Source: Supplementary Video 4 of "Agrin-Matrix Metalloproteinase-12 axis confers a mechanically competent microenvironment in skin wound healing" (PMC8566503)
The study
The authors ask how Agrin, an extracellular matrix proteoglycan, and the matrix metalloproteinase MMP12 affect the mechanics and collective migration of skin keratinocytes after wounding, using cultured cells, skin explants and mouse wounds.

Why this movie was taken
It is the control for movies of MMP12-depleted cells. Human HaCaT keratinocytes treated with control siRNA (siControl) were grown around a hydrogel block on a fibronectin-coated silicone film; removing the block left a clean cell-free wound. Single panel: grey is the microscope image of the cells (phase contrast according to the methods); green arrows are local velocity vectors from particle image velocimetry (PIV), which tracks image texture between frames. The methods give a 20× objective and images every 10 min over 24 h; no clock is printed. Axes are labelled X and Y position in µm (to about 6500 by 4900), but whether this scale is right is unsure. The "clideo.com" mark is a watermark.

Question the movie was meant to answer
How do control keratinocytes move as a sheet after wounding, in which directions, and how are velocities distributed across the field?

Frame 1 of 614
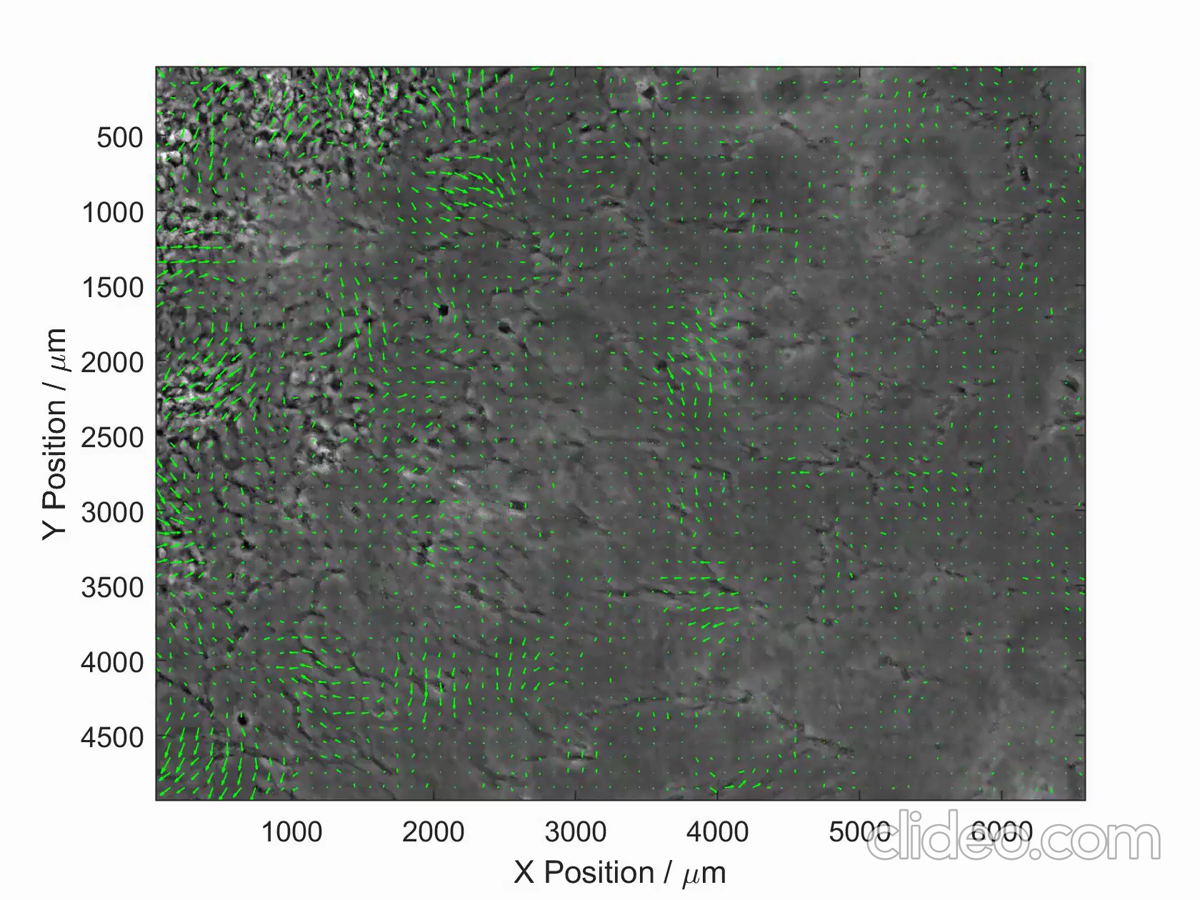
These HaCaT keratinocytes form a cohesive sheet that has just gained a free edge, and this frame cannot yet show whether they share a heading. In epithelial sheets generally, cells beside a gap extend lamellipodia, grip fibronectin through integrins and pull with actomyosin. E-cadherin junctions pass that tension to the rows behind, so followers align and the sheet moves as one. Agrin and MMP12 are proposed to tune this mechanical coupling. Here both should be near normal levels, since siControl leaves MMP12 in place, so this movie sets the baseline for the depleted cells.

The densely textured, phase-bright cells occupy the left side, with an irregular margin; the smoother area to the right is probably the open, fibronectin-coated film. Its dark, crease-like lines could be marks or wrinkles in the silicone, and this frame alone cannot tell which.

The PIV vectors form local patches that point different ways, but patches over the apparently bare film are as long and as orderly as those over the cells. They may reflect film deformation, drift or tracking noise, so the patches over cells are no safer as evidence that neighbours move together.

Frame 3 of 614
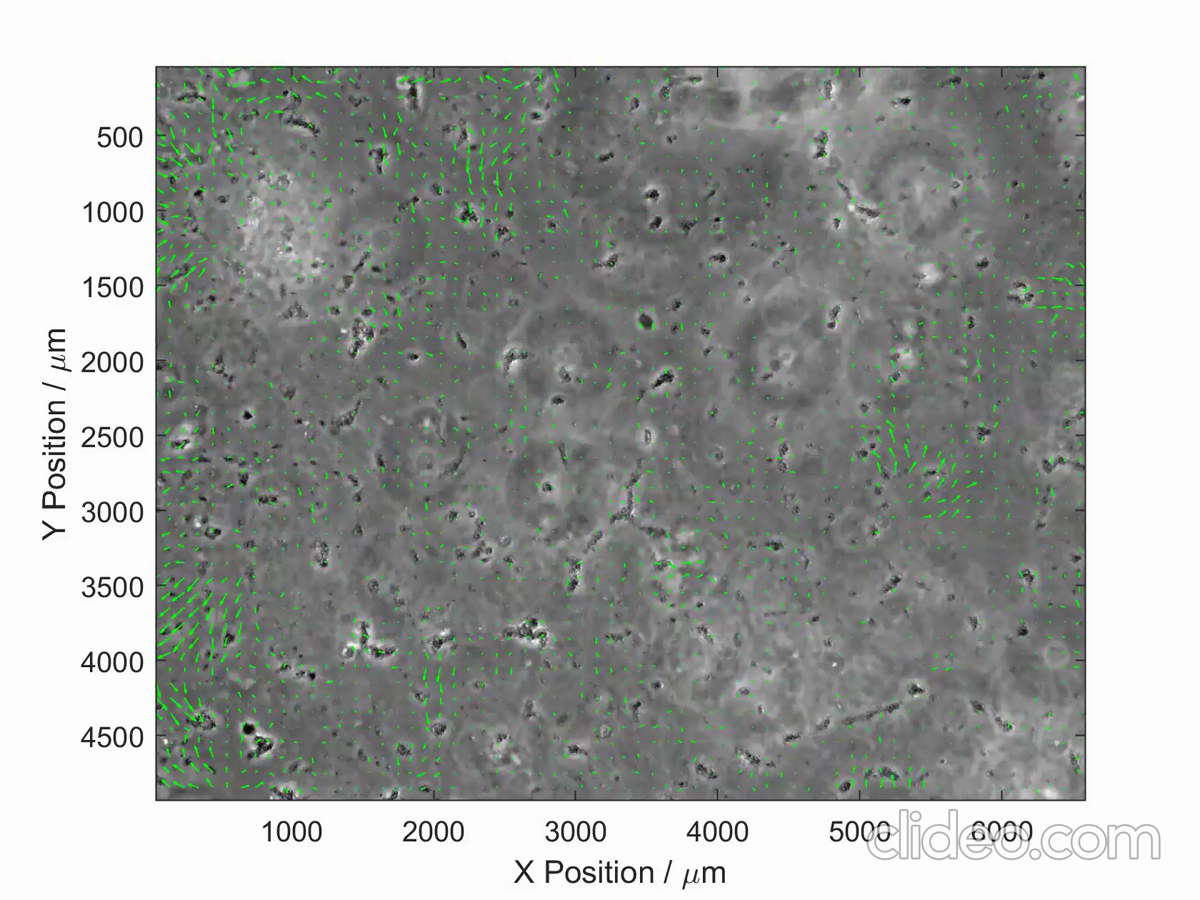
The keratinocytes cannot be shown to have migrated over this interval. The dense phase-bright cells along the left are no longer resolved, and the dark, crease-like lines have given way to scattered granular clumps across the whole field. HaCaT sheets typically advance at roughly tens of micrometres per hour, and retraction or detachment would not rearrange the apparently open film as well. A shift of stage or focus is therefore the likelier cause, supported by blurred rings that stay roughly in place, as optical blemishes would.

The clumps could be residue or film defects, and this frame does not identify them. PIV still gives its longest vectors mainly along the left margin, where cells were seen, in patches with differing directions; a smaller fan-like patch lies far into the presumed gap. Texture matching fails across such a jump, so none of these vectors can be read as cell movement, and guidance toward the wound cannot be judged yet.

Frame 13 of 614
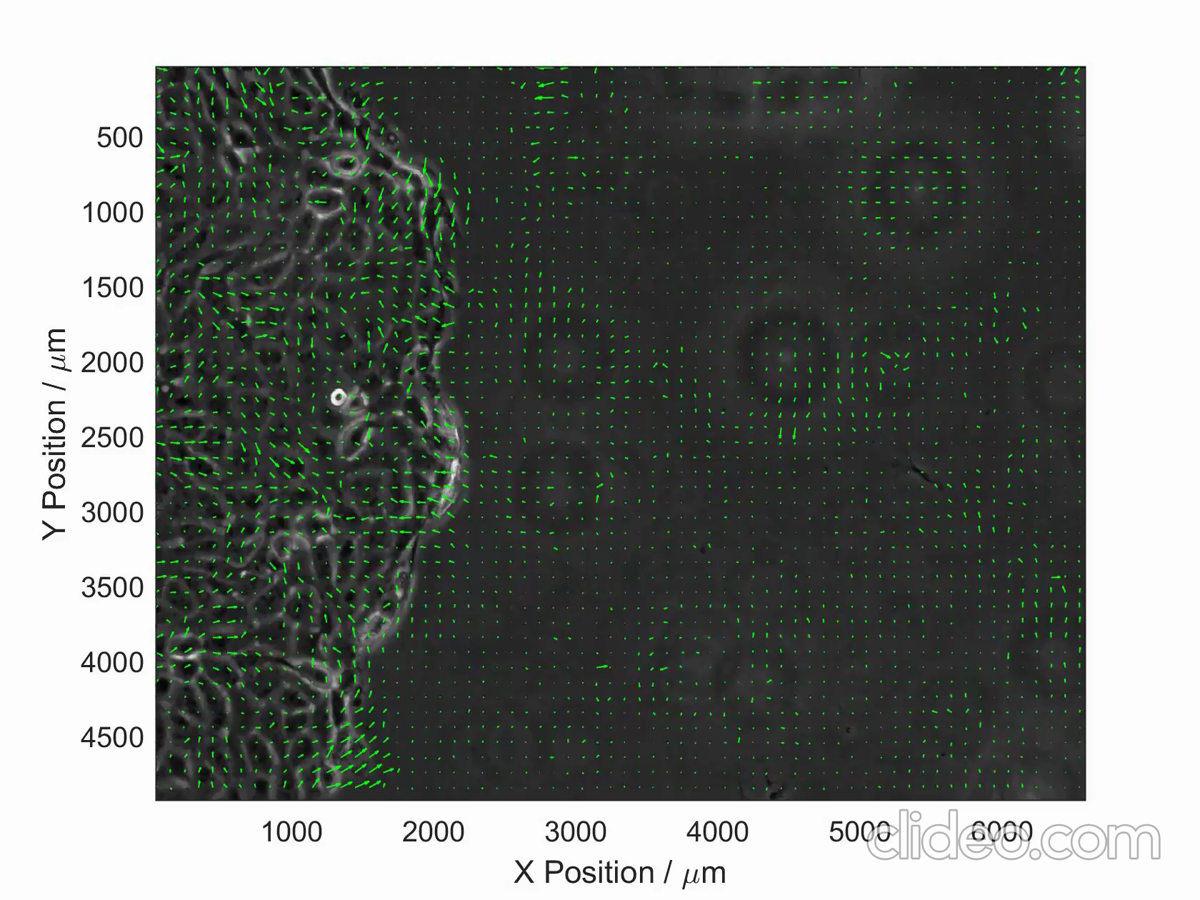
The keratinocytes now resolve as an intact, cohesive sheet facing bare film, so they had not retracted or detached. They reappear too abruptly, with the granular clumps gone, for migration to have built this edge. This supports the earlier reading of a focus or stage shift, and the rings that stay in place fit optical blemishes.

The sheet's front is continuous and lobed, with a phase-bright rim and no separate scouts ahead of it. Cells probably stay joined by cadherin junctions there, while stretches of edge differ in protrusion or simply keep the outline left by the block. One bright, round cell behind the front may be dividing or dying.

The longest coherent vectors lie at one end of the front and seem to point obliquely into the gap. Most of the interior has shorter, mixed vectors, so any outward motion is local and not yet shared by the rows behind. Vectors over empty film, some clustered on the rings, are not migration.

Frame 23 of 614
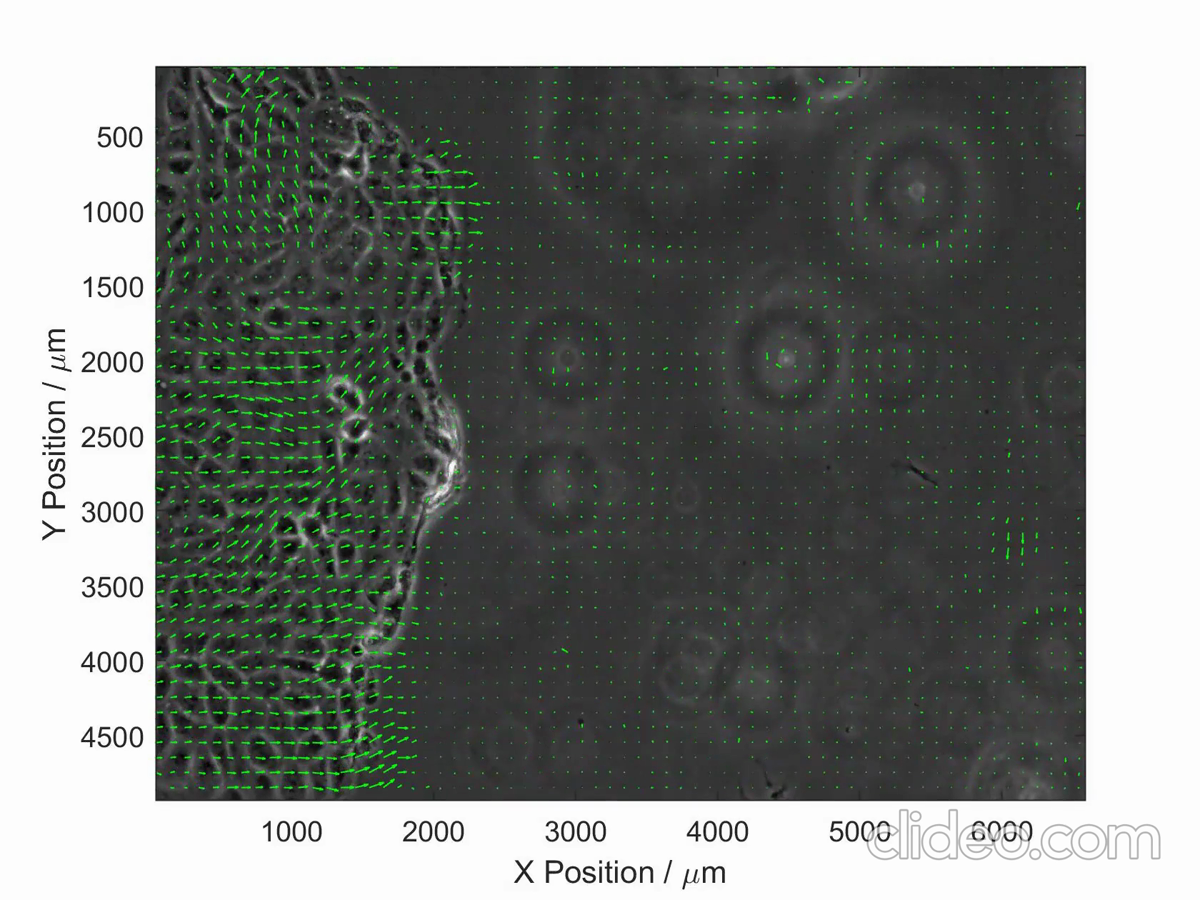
The keratinocytes now behave as a coupled sheet: followers as well as edge cells share a heading, mostly toward the wound. The mixed interior vectors have lengthened and aligned, with outward flow strengthening first along the end of the front that already led. That edge moves slightly onto bare film without breaking up, and a fixed dark mark on the film argues against drift.

Guidance is not uniform. In the upper interior, cells move roughly parallel to the wound edge, while the phase-bright middle lobe barely advances although cells well behind it stream toward it. Those followers therefore cannot simply be towed by the nearest front; they probably crawl themselves, crowd forward or feel pull from faster neighbours. In other epithelia, E-cadherin-borne tension and ERK waves orient followers this way, but neither is visible here.

The bright, round cell loses its compact outline beside another rounded cell already nearby, so a division is not established.

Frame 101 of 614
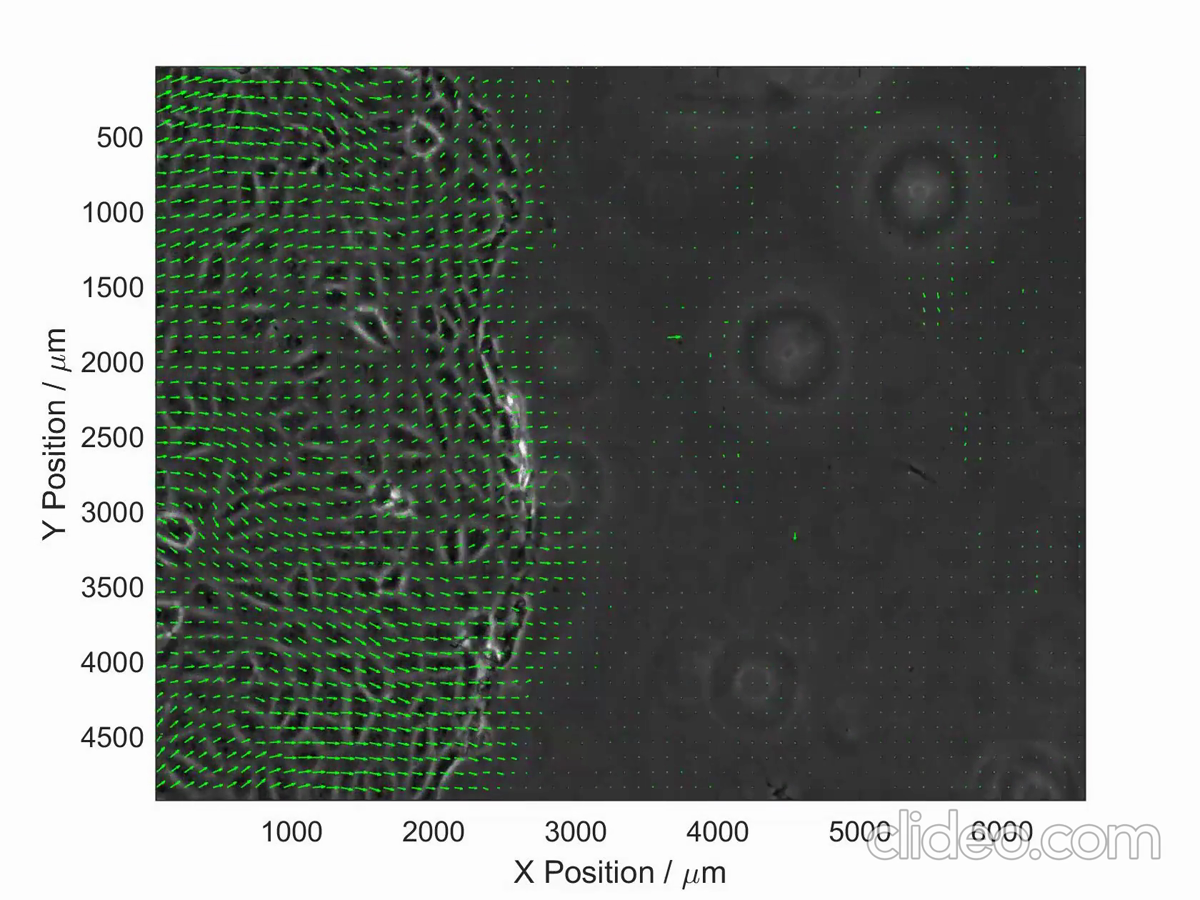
The keratinocytes now advance as one broad sheet. Edge and follower cells move together by roughly two to five cell widths, while the mark on the film stays put. The same image is held for about the first third of this stretch, so that standstill is not a pause by the cells, and vectors that briefly almost vanish afterwards do so while cells move at their usual pace.

The lagging lower stretch of the front gains most and the middle lobe and upper front gain less, so the margin straightens. Unbroken junctions probably restrain leading cells and pull laggards forward, though each stretch may simply crawl at its own speed.

The upper interior cells that had moved parallel to the wound have turned mostly toward it. The middle lobe, which I described as barely advancing, has now moved too, so its delay was temporary. The fastest flow shifts from middle to lower rows, and then also appears deep in the upper sheet, where followers outpace the front. That suggests intermittent, self-driven crawling rather than steady towing; local crowding could also contribute.

Just behind the upper and middle front, cells lie elongated along the edge, perhaps from tension along it or compression from behind.

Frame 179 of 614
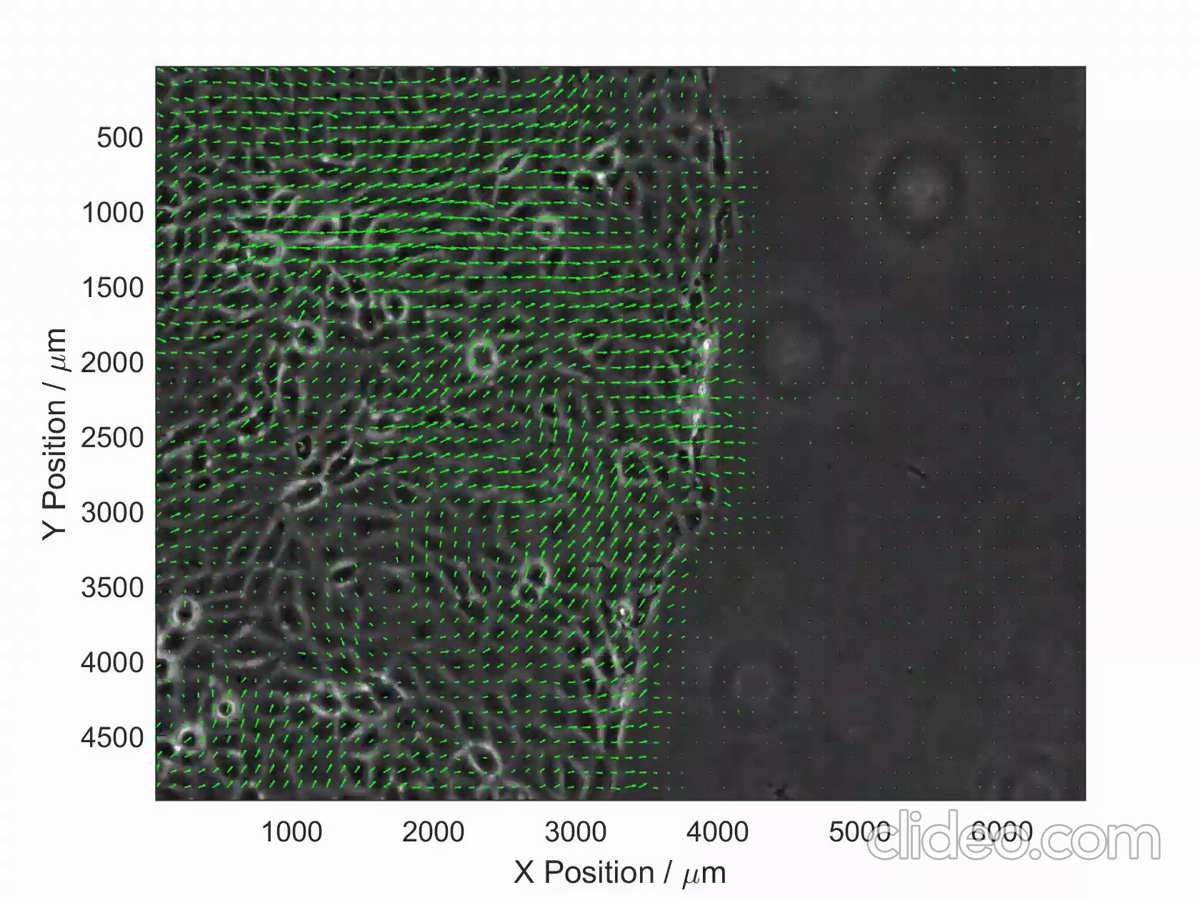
The keratinocyte sheet advances in a burst, after a phase in which many followers moved along the wound rather than into it. Cells in the lower interior first stream obliquely, then reverse to run parallel to the edge, and finally veer toward the gap. The middle front creeps during that detour, then moves two to three times faster as the followers turn. The front ends roughly four to eight cell widths ahead. Followers thus keep group coordination while their heading changes, as in the swirls of other crowded epithelia. Contact guidance between neighbours and self-driven crawling probably both contribute.

The upper front accelerates first and now leads, while the lower front trails, so the straightening I described was temporary. The same phase-bright cells stay on the middle rim and slide one to two cell widths along it, which suggests neighbours hold their places through lasting adhesions. Now the upper rows stream toward the gap, while many lower rear cells slow and spread. Rounded cells are scattered behind the front, but division is not resolved.

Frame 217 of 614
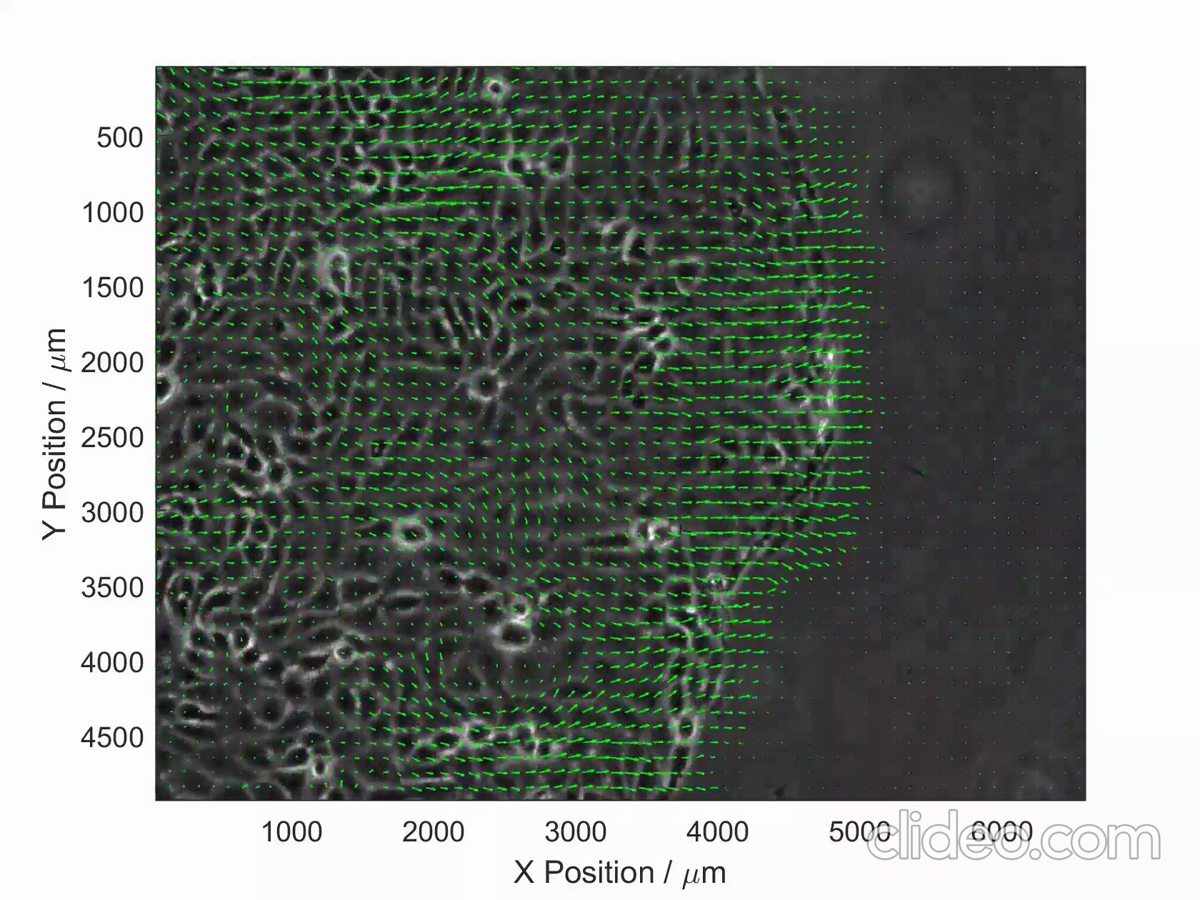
The keratinocytes keep advancing as an unbroken sheet, and the pulsing belongs mainly to the middle front. Its rim cells run fast, drop to about half that speed for a few images, then recover, while movement over the sheet as a whole hardly changes. The shorter vectors seen across the sheet during this stretch do not mean a lull, because arrow length varies between images independently of how far cells move. A local change in protrusion or in the pull from neighbours could slow the rim, though this movie shows neither.

The middle front gains roughly four cell widths and becomes the leading bulge, overtaking the upper front, while the lower front gains nearly three. The lagging middle lobe I described early on has thus become the leader, so leadership is not fixed. The same phase-bright cells still ride its rim, consistent with lasting adhesions.

By the end, fast, gap-directed movement forms a band several rows deep behind the front, plus upper and lower streams. Central followers slow and turn in mixed directions, so they no longer match the leaders' speed. The sheet probably stretches between them, while the lower rear cells become more compact, perhaps through crowding or division, though no division is resolved.

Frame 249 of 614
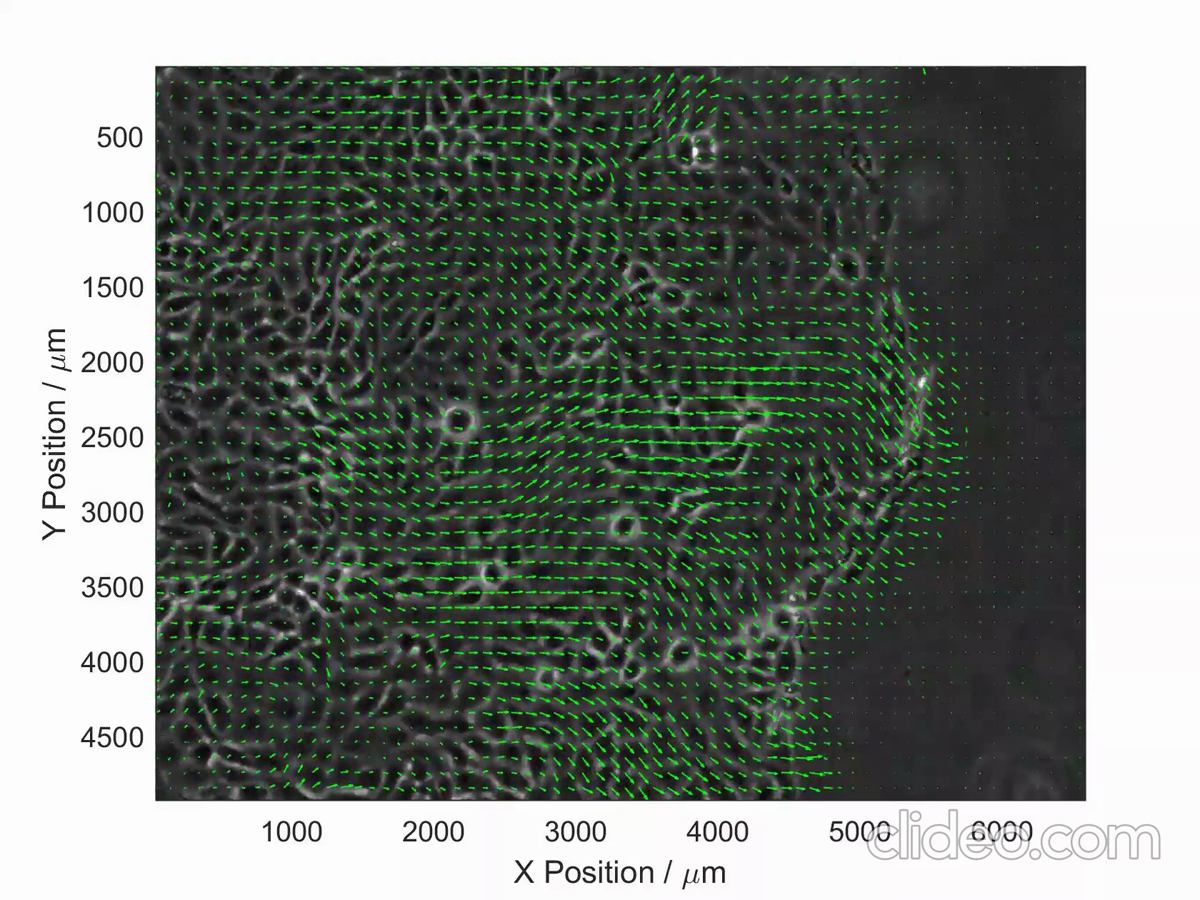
The keratinocytes let the middle front run forward and then slow sharply, while deep followers speed up. The rim first advances at full burst speed, then falls to about a third of it, as cells just behind it slow too. Meanwhile many cells in the lower half head obliquely toward the lagging lower edge, and some beside the notch move along the margin; the rim cells themselves slide toward the notch as they slow. Lower followers then accelerate toward the gap, and the central cells that had been slow join them in a fast stream behind the middle front.

Middle and lower front each gain about three cell widths and the upper edge two to three, so the bulge keeps its lead and the notch persists. Followers now outpace nearby edge cells, so local compression may replace the stretch I inferred earlier. They probably crawl actively, guided by neighbours and perhaps drawn toward the lagging edge; forces are not measured here.

Rear cells remain compact and slow. Two neighbouring cells behind the upper front round up side by side, probably both entering mitosis.

